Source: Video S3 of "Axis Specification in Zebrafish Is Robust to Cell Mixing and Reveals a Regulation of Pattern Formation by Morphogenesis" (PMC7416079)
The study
The authors cut all the embryonic cells off the yolk of early zebrafish embryos (at about the 256-cell stage, before the yolk syncytial layer forms), culture them as free aggregates called "pescoids", and ask how cells behave and become patterned without yolk-derived signals.

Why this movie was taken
It is part of the basic description of cell behaviour in early, untreated pescoids, imaged immediately after harvesting. All cells carry H2B-GFP (shown in grey), a histone fusion that marks chromatin and so reports nuclei and dividing chromosomes. Imaged by light sheet microscopy (SPIM), mounted in agarose and viewed from the side. Left panel: 3D projection of the whole explant. Right panel: a single optical plane labelled z=184um. One time point every 2.5 min; 61 frames, so about 2.5 h. No clock or scale bar is printed, and the orientation relative to the original embryo is not given.

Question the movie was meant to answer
How do cells behave in the explant soon after it is made: do they divide or move, and if so when, where and in what direction?

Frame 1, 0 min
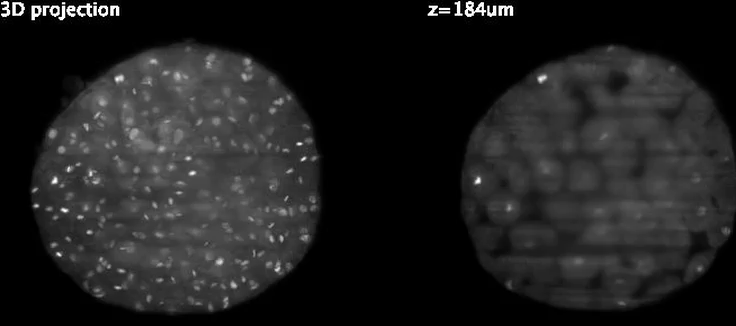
The pescoid is a ball of blastomeres cut from the yolk before the yolk syncytial layer forms, so it lacks that layer's signals and mechanical support. Its cells still carry maternal stores of proteins and mRNA. In intact embryos, these drive rapid cleavages of about 15 min, with almost no gap phases and little growth, passing as near-synchronous waves. Around the 512- to 1,000-cell stage, cycles lengthen and lose synchrony as zygotic transcription rises, and cells become motile. The movie asks whether isolated cells keep this programme, and whether their divisions or movements have a direction.

The explant is already rounded and cohesive. In the optical plane, large, rounded blastomeres appear as soft cytoplasmic haze, probably H2B-GFP not yet loaded onto chromatin, with dark gaps between cells that are probably fluid-filled spaces.

Many cells are in mitosis: across much of the explant, H2B-GFP is condensed into short, bright bars, consistent with metaphase plates or separating anaphase sets. Toward the upper side, several cells instead have rounder, dimmer nuclei, as in interphase or early prophase. Neighbouring regions therefore seem slightly out of phase, but one frame cannot show a wave or its direction. One cluster of scattered chromatin fragments may be a faulty division or a damaged cell.

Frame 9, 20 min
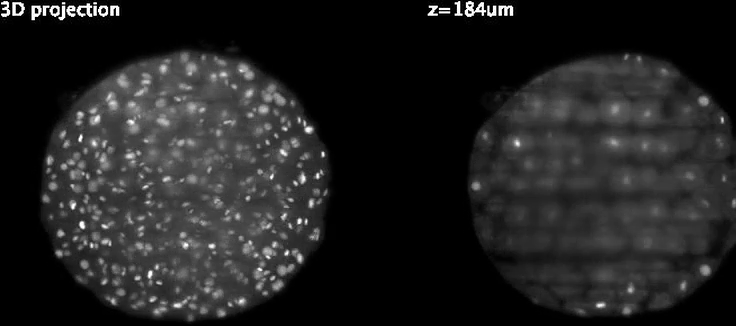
The cells complete one division round, pass through a brief interphase and start another, so the maternal cleavage clock keeps running without the yolk. The condensed bars of the first frame separate into daughter sets within minutes. By 8-10 min most nuclei are round and evenly filled with H2B-GFP, while a few cells at the upper-left margin are still dividing. This supports the earlier suspicion that the upper side lags.

At about 12 min, chromatin recondenses first in a patch of cells in the lower middle to right of the explant. Bars then appear across the lower half and both flanks by 20 min, while many upper nuclei stay round. Mitosis therefore sweeps as a wave, with about 15-20 min between rounds. This may reflect graded cycle timing between neighbours, or Cdk1 activity coupled between cells; the movie cannot separate these.

Nuclei become more numerous while the explant barely grows, as expected of cleavage. Its outline becomes rounder and the gaps in the plane close, probably through tighter cell packing. Directed migration is not evident.

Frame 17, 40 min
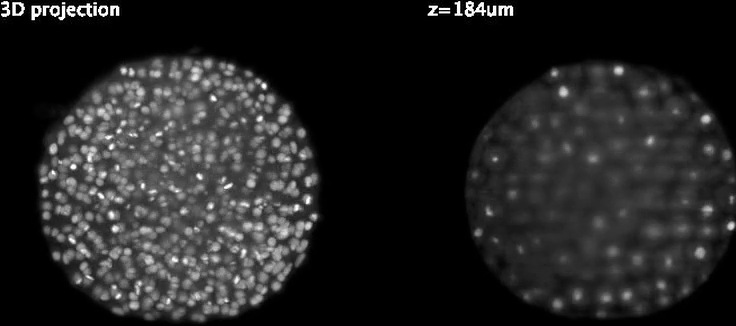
The cells finish the wave, then stay in interphase longer, and the next mitoses start with much less synchrony. At 22 min separating chromosome sets are widespread. By 27-30 min the remaining bars are mostly along the upper margin and left flank, so the wave ends where cells lagged before. By 32 min almost all nuclei are round. One bright cell at the upper-left margin lags further: its chromatin divides into two lobed sets only at about 35-38 min.

Many cells in the lower half, which were dividing by 20 min, still have round nuclei at 40 min, so their cycle now exceeds the earlier 15-20 min. From 38 min, metaphase-like plates appear scattered among interphase neighbours, in the centre and both flanks, without a clear front. This fits the mid-blastula transition, when a rising nuclear-to-cytoplasmic ratio titrates maternal replication factors and activates Chk1 in embryos; neither is measured here.

Longer interphase probably also lets nuclei swell and import more H2B-GFP: they become fuller and brighter, while the haze between them changes little. Import alone may therefore not explain the gain, and new H2B-GFP may still be accumulating. No directed migration is evident.

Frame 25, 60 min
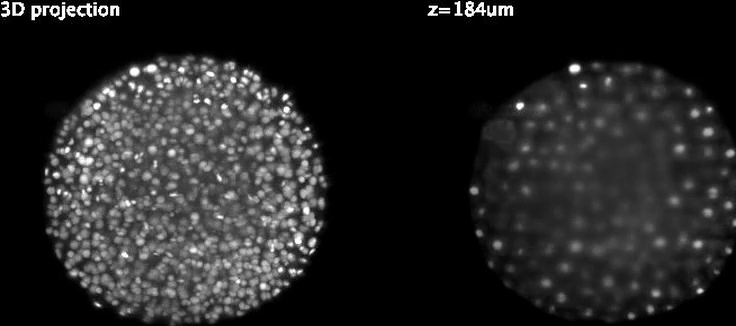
The cells complete another division round, but it is stretched and only loosely coordinated, as expected of cycles lengthening at the mid-blastula transition. Scattered plates at 40-42 min give way to metaphase and anaphase figures across much of the explant by 48-52 min, with interphase neighbours in between. The lower half, dividing at about 20 min, is full of bars again near 50 min, so its cycle is now roughly 30 min.

Mitoses thin out everywhere after 55 min. By 60 min the lower cells are nearly all in interphase, while a few mitoses persist along the flanks and upper margin. All sides divide around the same mean time, so little of the old lower-to-upper order survives cell-to-cell differences in cycle length.

The daughters' nuclei are smaller and more tightly packed in an explant of nearly unchanged size, so cleavage still outpaces growth. Two large, very bright nuclei at the upper-left margin are probably the daughters of the cell that divided at 35-38 min; they swell through interphase while neighbours divide, so they are out of phase. From about 55 min the optical plane also shows, at this margin, a hazy rounded body without a bright nucleus, about as wide as a starting blastomere: perhaps a cell that stopped cleaving. The displacement at 60 min shifts and turns the whole explant, so it is not migration.

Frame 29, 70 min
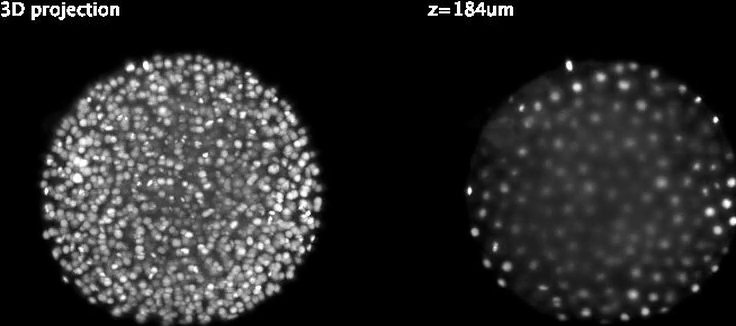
The cells pass into a shared interphase: mitoses become rare everywhere, so some of the common rhythm survives although no wave sweeps through. The upper-margin mitoses still visible at 60-65 min largely resolve into round daughter nuclei by 68-70 min, closing the round that peaked near 50 min. Condensed figures then make up only about 2-3% of resolvable nuclei, against roughly a sixth at 50 min. The few plates and separating sets are scattered in the centre, along the flanks and in some lower cells. Such a lull would not appear if cells were fully out of phase; each cell's lengthening interphase, probably with slower replication and checkpoint control, is loosening the shared maternal clock but has not yet erased it.

At the upper-left margin, one of the two very bright sister nuclei narrows into a compact bar at 68-70 min in the optical plane, so this cell is probably entering mitosis rather than dying. It does so a little over 30 min after its own birth, an interval like that of other cells, so it is out of phase rather than slow. Other bright nuclei on the left flank stay large and round, and could be delayed or polyploid.

Nuclei show no coherent displacement relative to their neighbours, so directed migration remains undetected.

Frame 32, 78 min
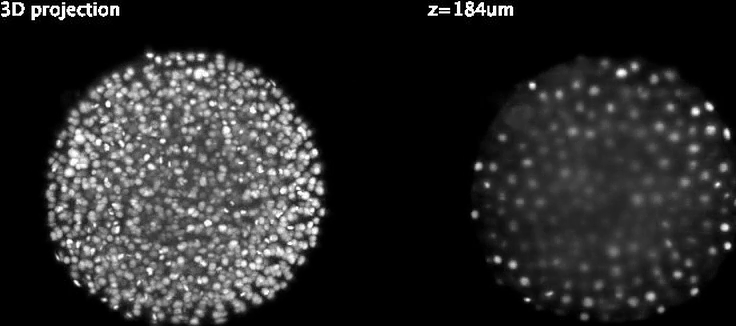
The cells begin another division round after the lull, but they enter it one by one across the explant, with no sweeping front, as expected when each cell's own lengthening cycle sets its timing. Between 72 and 78 min, fresh metaphase plates and separating sets appear in the centre, on the right flank and among the lower cells, beside round interphase nuclei. Some lower cells are therefore dividing about 25-30 min after that region's last peak, although individual lineages cannot be followed. By 78 min the nuclei look smaller and more numerous in an explant of similar size, so reductive cleavage continues.

The bright cell at the upper-left margin completes chromosome segregation: its compact bar at 70 min becomes two sets by 72 min, which are farther apart at 75 min. Its equally bright sister appears to segregate by 75 min too. Both thus divide about 35 min after their common birth near 38 min, so they follow an ordinary cycle started late, which argues against damage or polyploid arrest.

At 78 min the explant turns as well as shifts, and the optical plane samples different nuclei. Their changed positions are therefore not evidence of migration.

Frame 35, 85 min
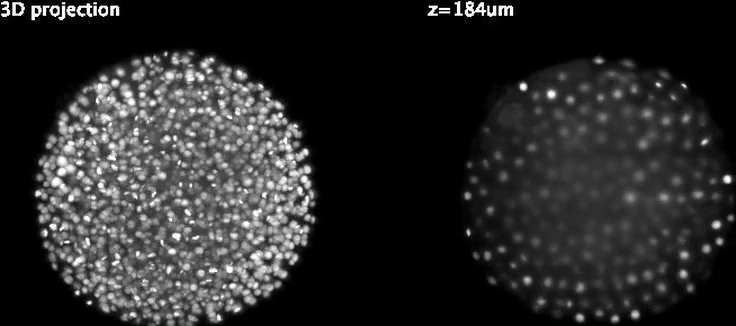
More cells are in mitosis again, now mainly in the centre and the lower left. Chromatin is condensed into short plates or paired sets in many cells there from 80 to 85 min, while the upper cells and, by 82-85 min, most of the lower-right cells keep round interphase nuclei. This is about 30-35 min after the lower half's last peak, so the cycle is probably still lengthening slightly. The lower half no longer divides as one block: timing is mostly cell by cell, with small neighbourhoods sharing a phase, perhaps because daughters inherit it from their mothers. Dividing cells sit beside interphase neighbours, and their plates point in various directions, with no obvious shared division axis.

Some nuclei at the upper surface look flattened along the margin in the optical plane. They could belong to an outer layer starting to flatten, as the enveloping layer does in embryos, but tangential mitotic plates could look similar.

The explant again shifts as a whole, so directed migration remains undetected.

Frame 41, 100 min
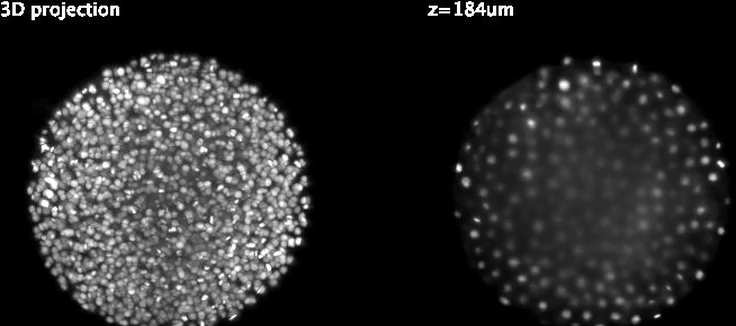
The cells carry this loose division round through region by region, so the pescoid is still cleaving but no longer as one unit. Plates and separating sets in the centre and lower left at 85 min also appear on the left flank and among upper-left cells by 88-90 min. By 95 min most upper-left nuclei are round and evenly filled.

From 95 to 100 min, condensed figures become frequent in the lower right, and a small group gathers at the left to upper-left margin. The lower-right cells are the late ones this time: their region was almost entirely in interphase at 82-92 min, and it last peaked at about 50-57 min. Many of them may therefore have taken about 40-45 min, although some divisions there near 78-80 min and the lack of lineages leave room for shorter cycles. The side that lagged earlier is no longer the only one to lag.

The nuclei are again smaller and more crowded without clear growth of the explant. Large, bright nuclei persist on the left flank; one looks irregular or lobed at 98 min, which could mean abnormal segregation or overlapping nuclei. No coherent cell migration is evident.

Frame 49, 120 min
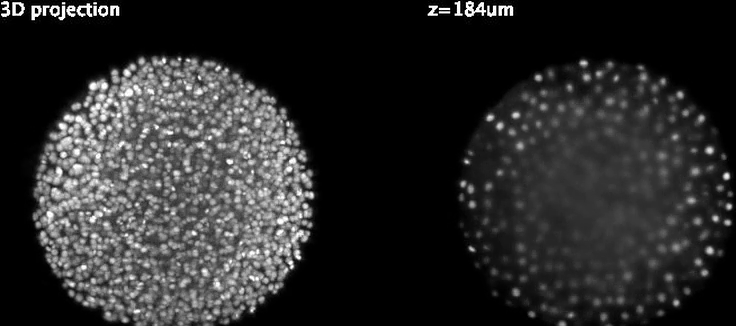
The cells now spend most of their time in interphase and divide singly, so cleavage continues without a recognisable wave. The late group at the left to upper-left margin segregates its chromosomes between about 100 and 105 min, and by 110 min that margin holds mostly round nuclei; late divisions in the lower right also thin out by then. From 108 to 112 min, small plates and paired sets are sprinkled through the centre and lower half, beside interphase neighbours. By 118-120 min they are fewer and most nuclei are round. The lower cells show no clear peak 30-35 min after 85 min, which suggests further cycle lengthening or greater spread in timing, probably as slower replication and gap phases take hold.

The left-flank nuclei end up larger and fuller than many in the centre, probably because they are in a long interphase with more time to swell and import H2B-GFP. Light scattering could exaggerate the difference in brightness.

The explant turns between about 100 and 108 min and then drifts as a whole, coming to rest by 120 min; no directed cell migration is evident.

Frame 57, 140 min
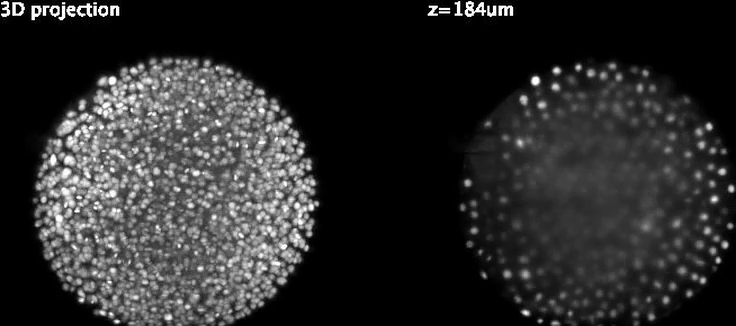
The cells keep dividing out of step, and mitosis now reaches the left flank, whose cells were in long interphase at 120 min. Small plates and paired sets lie mainly in the upper centre at 120-122 min and are scattered through the centre and lower half by 128-132 min. From 132 to 140 min they become more frequent among the left-flank cells, where many full nuclei give way to condensed figures and smaller daughters. This supports my reading that those nuclei were large because interphase was long, and it qualifies "without a recognisable wave": the left flank still lags, perhaps through inherited cycle phase.

Plates show no obvious common axis, even between close neighbours, so division orientation is probably set locally.

A few nuclei at the upper-left margin stay very large, and one is broad and oval at 138-140 min. It could be polyploid, or belong to a flattening surface cell; H2B-GFP alone cannot decide. Coherent migration remains undetected.

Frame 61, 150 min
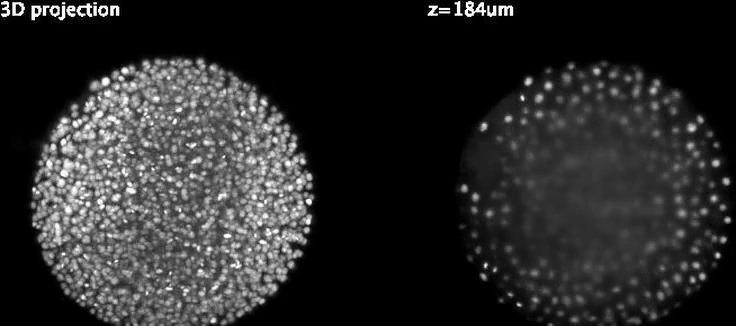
The cells start another loose set of divisions, centred on the middle and lower half, so cleavage outlasts the loss of synchrony. Short plates and paired sets, sparse in the centre at 140 min, become more frequent from 142 to 150 min and reach the lower right flank, always beside interphase neighbours. The left flank is by then mostly round nuclei again. Regions thus remain somewhat out of phase, probably from inherited timing, with no sweeping front.

One cell at the upper-left margin condenses its chromatin at 142-145 min and separates two sets by 148 min. Mitosis itself is therefore still quick, and the added cycle time must lie mainly in interphase. Its very bright neighbour stays undivided through at least 148 min. A scattered, many-part figure at the lower right at 148 min may be a multipolar division or several overlapping mitoses.

Over the whole movie, the isolated cells pass from waves to asynchronous cleavage without yolk. Plate axes look mixed, and no directed migration is detectable, though short-range movements could be missed.

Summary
The pescoid's blastomeres carry a maternal cleavage programme that runs without yolk-derived signals. At 0 min many cells are in mitosis. They return to interphase by 8-10 min, and a new mitotic wave starts in the lower middle to right at about 12 min and reaches the upper margin and left flank by 27-30 min. Rounds then lengthen from about 15-20 min to roughly 30 min in the lower half (peaks near 20 and 50 min, then a broad plateau at 80-95 min) and lose synchrony. Condensed figures make up about a fifth of resolvable nuclei near 20 min, a sixth near 50 min and about one in twenty at 80-95 min. A near-silent lull at 67-72 min shows that a shared rhythm still remained then. By 110-150 min divisions continue out of step, with weak regional bias. Nuclei become smaller and far more numerous while the explant keeps its size, so cleavage partitions existing cytoplasm. In intact embryos, likewise, coherent waves in cycles 8-9 give way to local patterns in cycles 10-11 (PMC13680386). This fits the mid-blastula transition, in which, in embryos, a rising nuclear-to-cytoplasmic ratio titrates maternal replication factors and Chk1 slows the cycle; none of these is measured here. The explant stays round and cohesive.

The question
Cells divide throughout, at first in a wave running from the lower side toward the upper and left margins (12-30 min), then in looser rounds (about 38-65 and 75-105 min), and finally almost individually. The wave is a direction of timing, not of cell movement. Metaphase plates show no common axis in the projection. No directed migration is detectable: the larger shifts, near 60, 78 and 100-108 min, move and turn the whole explant. The movie answers the division part clearly, but movement and division direction only partly, because 2.5-min sampling, crowding and turning hide slow or short movements and lineages. Unknown embryonic orientation prevents assigning the wave to an embryonic axis.

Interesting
1. The late-dividing side changes: the upper-left and left at 27-30 min, the upper margin at 60-65 min, then the lower right and a small left-margin group at 95-105 min. In intact embryos, waves have been described from the animal pole toward the margin, so the first laggards could be former margin or the cut site. The first lag is fairly certain; a fixed slow side is not, and turning of the explant could contribute. Test: mark the margin before cutting and track divisions.

2. Two large, bright upper-left nuclei are probably sisters: they form at 35-38 min, swell while neighbours divide, and both appear to divide at 70-75 min. Their cycle of about 35 min is ordinary but out of phase. Another bright nucleus stays undivided through at least 148 min and could be polyploid, damaged or simply delayed. Confidence is moderate. Test: label membranes, measure DNA content and trace lineages.

3. In the optical plane, a hazy rounded body at the upper-left margin, about as wide as a starting blastomere, shows no bright nucleus from about 55 to 98 min, and a similar hazy patch is there at about 130-150 min. It could be a cell that stopped cleaving, anucleate cytoplasm or retained yolk. Confidence is low to moderate, since its nucleus could lie outside the plane. Test: combine membrane and yolk labels with imaging from several angles.

